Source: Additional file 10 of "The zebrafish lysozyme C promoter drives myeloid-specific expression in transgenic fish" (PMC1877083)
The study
The authors make transgenic zebrafish in which the promoter of lysozyme C (lysC), a gene previously reported in macrophages, drives a fluorescent protein. They examine which cells are labelled and how these behave in living larvae, including after wounding, bacterial infection and injection of particles.

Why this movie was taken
It belongs to the particle-uptake assay. Red fluorescent microspheres, 2 µm in diameter, were injected into the tissue of anaesthetised, agarose-mounted 4 days post fertilization lysC::EGFP larvae, typically just posterior to the swim bladder. Green is EGFP in lysC reporter cells; red is a microsphere. Single panel with two EGFP-expressing cells, time-lapse confocal microscopy (probably projections of Z stacks, as for the related images). One frame every 20 s, clock printed from 0 to 440 s. No scale bar; the microsphere gives a rough guide. The time since injection is not stated for this movie.

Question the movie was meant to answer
How do the labelled cells behave over several minutes after microsphere injection, in shape, position and relation to each other and to the microsphere?

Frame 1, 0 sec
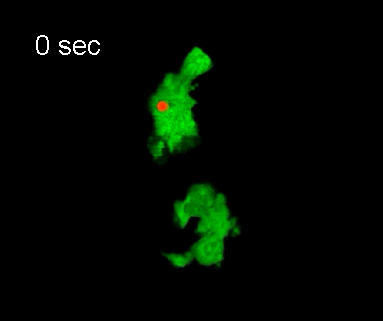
These are two innate immune cells in the tissue of a living larva, both with the lysC promoter switched on and filled with EGFP, so the reporter shows the shape of their cytoplasm. The paper treats lysC as a gene reported in macrophages. Later work lists the same kind of lysC reporter line as a neutrophil label [PMC7289964], so expression alone does not fix the identity of these cells. Such leukocytes crawl by polymerising actin into thin protrusions at the front while myosin contraction pulls in the rear. The same actin machinery lets them wrap and engulf particles. The inert microsphere tests that uptake, and the time-lapse asks how the cells move with it and around each other.

Both cells are already spread and irregular rather than round, as expected of active, motile cells. Judged against the 2 µm bead, the bead-associated cell is a little over 20 µm long. It has a bulbous lobe on a narrower neck at one end and, at the other, dim skirts that are probably thin lamellae containing little cytoplasm. The bead fills an EGFP-poor disc within its outline, with EGFP there well under half that just around it. This suggests a bead displacing cytoplasm from a phagosome, but a bead pressed into the surface could look similar. The second cell has no bead and curves around a gap, with a tapered process; a small EGFP-poor ring in that half could be a nucleus or vacuole. The two are clearly separate, and one frame cannot show which way either is moving.

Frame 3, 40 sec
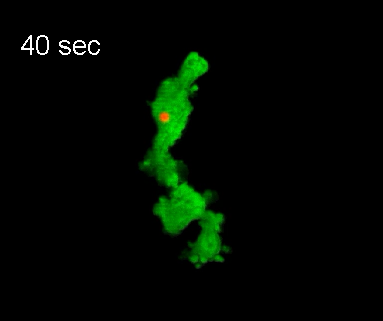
The bead-carrying cell is now crawling toward its neighbour, and the two meet or nearly meet at 40 s. Its front advances about 4 µm while the bulb at the far end moves about 1 µm, so the body stretches and narrows behind the front. The dim skirts persist at this advancing end, supporting the lamella reading and making the bulb the trailing end. Probably actin polymerisation is outpacing myosin-driven retraction of the rear.

The bead moves about 2 µm the same way, so the cell is carrying it. The EGFP-poor disc moves with the bead and stays ringed by cytoplasm, although it is shallower than before. This favours uptake over a bead fixed in tissue; firm surface attachment remains possible.

The second cell gathers cytoplasm into a broad lobe facing the newcomer, joined by a narrow bridge to its other half. There the tapered process withdraws and rounded knobs appear, probably retraction remnants or blebs. Contact could reflect attraction or chance, and a projection cannot prove that the membranes touch.

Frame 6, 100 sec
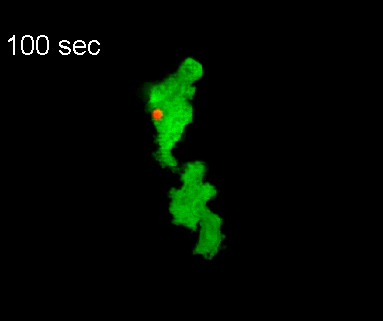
The bead-carrying cell has reversed: after brief contact it withdraws its front while its neighbour pushes forward. The outlines overlap broadly at 60 s, are joined by a narrower bridge at 80 s, and by 100 s only a faint thread spans the gap. The arm has shortened by about 3 µm and lost its dim skirts, while a new one fans out on the flank near the bead. The earlier advance was therefore a transient protrusion rather than sustained crawling. Probably actin assembly has shifted to the flank as myosin contracts the old arm. Contact inhibition, known in fly macrophages when their lamellae collide [PMC4398973], could cause this, but so could spontaneous repolarisation.

The bead first follows the advance, then moves back to the cell's margin, supporting its attachment to or uptake by this cell.

The second cell extends a blunt lobe about 4 µm and draws in its opposite end, where most knobs disappear, supporting retraction there. At 60 s it shows two thin EGFP-poor rings, one on each side of its narrow bridge. They could be two lobes of one nucleus, as in a neutrophil, or separate vacuoles. Only the ring at the bridge stays distinct by 100 s.

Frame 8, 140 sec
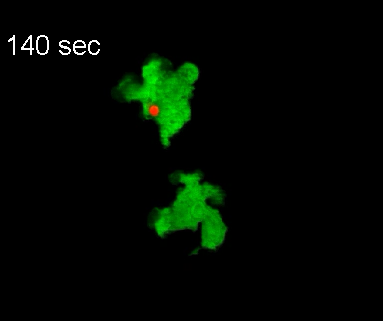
Both cells are now separating and repolarising: each withdraws the arm that met the other and builds new fronts elsewhere. The thread between them is gone by 120 s, and by 140 s the gap is about 4 µm. The bead-carrying cell's old arm shortens by another 4 µm into a tapered stub, while two lobes with dim, lamella-like edges grow 5–6 µm from its bead-side flank. The old front has thus become a retracting rear, and the bulb was a trailing end only during the earlier advance. Probably two actin-driven fronts are competing before one dominates.

Cytoplasm now extends past the bead's outer side, either a cup closing around it or a protrusion passing an already engulfed bead.

The second cell's facing lobe flattens and retreats about 2 µm as a new lobe extends about 4 µm from its side, mostly after 120 s. Its far end retracts, leaving a faint remnant, perhaps a retraction fibre. Withdrawal by both cells fits contact inhibition, but their main new lobes point to the same side, so a shared tissue cue is possible.

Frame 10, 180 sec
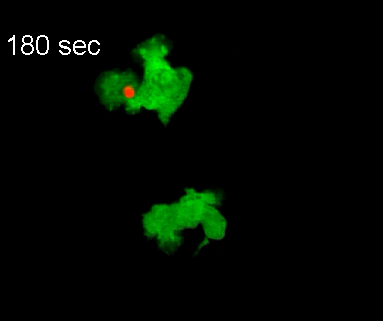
Both cells now move apart by strengthening their new fronts and retracting the sides that met, widening the gap from about 4 to nearly 12 µm. The bead-carrying cell's old arm shortens another 4 µm, mostly by 160 s. Its two lobes each grow 3–4 µm, one away from the neighbour and one sideways, so neither front has won. Both end in dim, lamella-like margins, probably built by actin.

The bead shifts nearly 6 µm into the base of the sideways lobe, farther than the main body moves, with EGFP all around it. This strengthens the case for uptake, with a phagosome probably carried by cytoplasmic flow or motors, although surface transport remains possible.

The second cell's contact lobe collapses about 3 µm. Its side front advances until 160 s, then a new lobe turns away from the neighbour. This turn favours repulsion over one shared cue, but proves neither. Its far remnant stretches into a thread with a nearly fixed tip as the lobe withdraws, supporting an anchored retraction fibre.

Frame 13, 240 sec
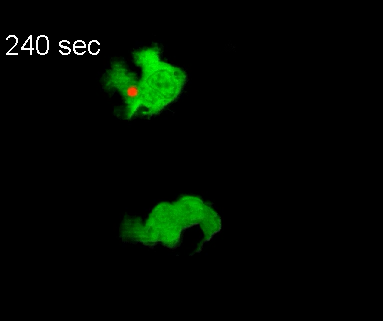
The bead-carrying cell now stops advancing and compacts, while its neighbour switches to a new sideways front. In the bead-carrying cell neither competing lobe wins. Both pull back 1–2 µm, the sideways one thinning and becoming notched, and the old arm rounds off by 220 s. A small dim lamella then appears beside the bead at 240 s, so this cell is still trying directions. Its bead moves less than 1 µm and stays at the lobe's base as the lobe recedes, which fits cargo held near the cell body.

A thin EGFP-poor outline, about 5–6 µm across with a mottled interior, sharpens in this cell. It is probably the nucleus. A single oval favours a macrophage over a segmented neutrophil, but a projection could hide lobes.

The second cell's lobe pointing away from its neighbour fills by 200 s, then retreats about 2 µm as a sideways lamella extends about 4 µm, mainly after 220 s. This second turn weakens the repulsion reading. The gap still widens to about 15 µm, and the tail thread's tip barely moves, as an anchored fibre would.

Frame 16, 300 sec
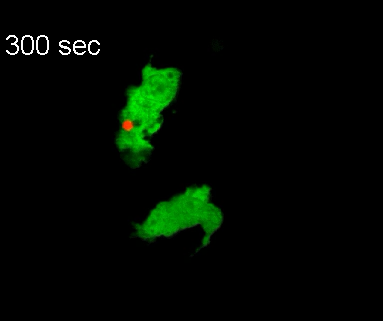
The bead-carrying cell has now repolarised toward its neighbour: the small lamella beside the bead has become its dominant front. The tip advances steadily, about 9 µm in 60 s, while both older lobes withdraw; the sideways one is nearly absorbed by 300 s. The nuclear oval moves only about 1 µm, so the cell elongates before its body follows. Probably actin assembly concentrates at the new front while myosin contracts the losing lobes. A thin thread left at the rear resembles a retraction fibre.

The bead travels 6–7 µm behind this front and ahead of the nucleus, again favouring uptake. The EGFP-poor spot beside it at 300 s could be a vacuole or a gap between folds.

The second cell abandons its sideways front: that lamella retracts about 2 µm after 260 s, and a new lobe rises from its neighbour-facing side by 300 s. The gap shrinks to about 8 µm, so any repulsion was short-lived; attraction remains unproven.

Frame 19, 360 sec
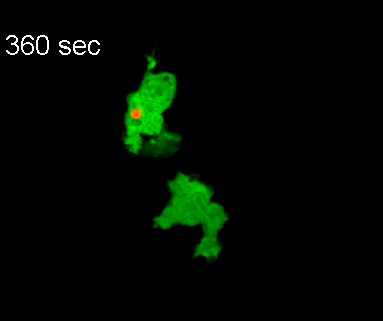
Both cells now build fronts toward each other, narrowing the gap from about 8 to 4 µm without visible contact. The bead-carrying cell's dominant front does not last: cytoplasm fills it by 340 s, then it retracts about 3 µm. A thin lamella meanwhile fans out 6–7 µm wide on the flank toward the neighbour, probably a fresh actin network.

The bead moves back nearly 3 µm with the failing front, mostly after 340 s, passing the nearly stationary EGFP-poor spot. At 360 s the bead sits in its own EGFP-poor disc, so that spot is probably a separate vacuole. The rear thread gains a cytoplasmic knob and its tip reaches outward, so it is not simply a passive retraction fibre.

The second cell grows two neighbour-facing lobes by 340 s that merge by 360 s, while its sideways end withdraws about 4 µm. Its anchored tail thread refills into a broad lobe, so it too is more than a passive fibre. An EGFP-poor ring, clear at 320 s, stretches into a narrow loop toward the tail's neck, probably a deforming nucleus, though a vacuole is possible.

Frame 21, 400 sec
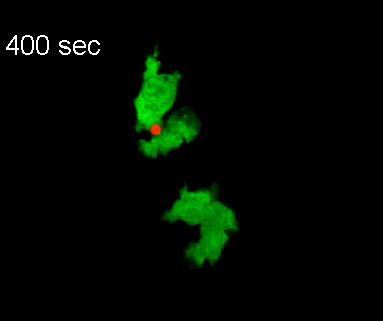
Both cells give up their approach without touching, and the gap widens from about 4 to nearly 7 µm. The bead-carrying cell's newest lamella fills with cytoplasm by 380 s, then spreads about 4 µm sideways and back along its flank. The old front thins and its link to the body breaks, opening the enclosed EGFP-free gap and leaving the new front on a narrow neck. Probably actin keeps assembling at that front while myosin contracts the old one.

The bead moves about 4.6 µm, mostly after 380 s, into this neck. EGFP overlapping it falls, probably because the cytoplasm is thin there. It changes fronts with the cell while the nuclear oval barely moves, which favours internal transport, though the bead's marginal position leaves surface attachment possible. The rear knob thickens into a lobe.

The second cell's facing lobe retracts 2–3 µm while its tail neck nearly doubles in width and the tail grows a dim lamella. Its loop fades, perhaps as a nucleus deforms or shifts depth. The withdrawal weakens any sustained attraction.

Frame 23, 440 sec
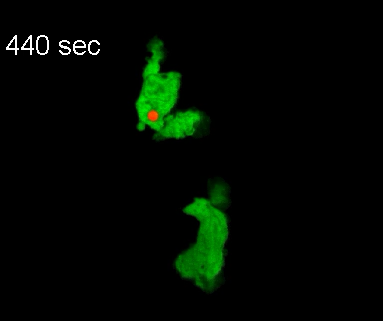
Both cells end the movie still repolarising, without renewed contact, and the gap widens from nearly 7 to about 9 µm. The bead-carrying cell withdraws the remains of its old front about 3 µm. Its sideways lobe narrows but keeps a dim lamella, whose edge advances nearly 2 µm. At the opposite end the rear lobe broadens into a dim skirt, mainly after 420 s, so this cell again has two competing fronts.

The bead returns about 2.5 µm from the neck toward the nearly stationary nuclear oval. It again fills an EGFP-poor disc with a complete rim of EGFP. This fits a phagosome carried inward by cytoplasmic flow or motors, though projection still cannot exclude a surface bead.

The second cell straightens as its facing lobe narrows about 4 µm. Its tail fans out sideways as a dim lamella by 420 s and fills by 440 s, while its tip extends about 5 µm away from the neighbour over the interval, becoming the larger front. A smaller lamella still grows toward the neighbour, so simple repulsion is not supported. Lengthwise streaks could be a stretched nucleus or membrane folds.

Across the movie, the cells remodel rapidly and touch at most briefly; the bead stays with one cell.

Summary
Two lysC-reporter leukocytes, one carrying a microsphere, repeatedly build and dismantle fronts while making little net progress. In such cells, actin polymerisation is known to extend thin lamellae and myosin contraction to withdraw losing regions. Here, dim edges spread, often fill with cytoplasm, then retract within about a minute or two.

The bead-carrying cell stretches toward its neighbour and they meet or nearly meet at 40–80 s. Only a faint thread remains at 100 s, and it is gone by 120 s. Both cells then repolarise, separating to about 15 µm by 240 s. The bead-carrying cell next extends about 9 µm back toward its neighbour by 300 s. Facing fronts narrow the gap to about 4 µm at 360 s, but both withdraw without renewed contact. By 440 s they are about 9 µm apart and each has two fronts in different directions.

The bead stays with one cell, shifting between its fronts and body. It travels over 30 µm in all yet ends only about 2–3 µm from its starting point.

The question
The movie answers partly. For shape it is clear: both cells remodel continually, as frames 0, 100, 240, 360 and 440 s show. For position, they explore locally rather than migrate persistently.

For their relation to each other, they approach, probably touch once (40–80 s), separate, and approach again (300–360 s). Neither attraction nor repulsion explains the whole sequence, and one pair cannot separate either from chance.

For the bead, one cell carries it throughout. EGFP drops to roughly 30–65% of the surrounding level at the bead in every frame, and at 160, 240, 360 and 440 s a complete rim of EGFP surrounds that disc. This favours uptake, a bead displacing cytoplasm, but projection cannot exclude a bead pressed into the surface. The engulfment itself is not seen, and the second cell takes up no visible bead.

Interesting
1. Thin tails become new protrusions. The second cell's thread at 240 s is a lobe at 360 s and its larger front at 440 s; the bead-carrying cell's rear thread also thickens. The second cell's thread keeps a nearly fixed tip from 140 to 320 s, so retained adhesions may guide re-entry. The refilling is clear, the mechanism a guess. Test: image actin and adhesion markers, and sever threads by laser.

2. The bead moves largely independently of the nuclear oval, about 4.6 µm at 360–400 s while the oval barely shifts. Cytoplasmic flow or motors could carry a phagosome. I am moderately confident of internal transport. Test: label phagosomal membrane and microtubules, use pH-sensitive beads, and perturb microtubules or myosin.

3. The two cells may differ in nuclear shape. A single EGFP-poor oval with a mottled interior persists in the bead-carrying cell (180–440 s), suggesting a macrophage. The second cell shows two EGFP-poor rings either side of a narrow bridge at 60 s, and a ring that stretches into a loop toward its tail at 360 s. These could be lobes of a flexible neutrophil nucleus; multi-lobed neutrophil nuclei are reported in zebrafish [PMC6288403]. Confidence is low for both, because the outlines could be vacuoles or folds. Test: combine a nuclear marker with mpeg1 and mpx reporters.

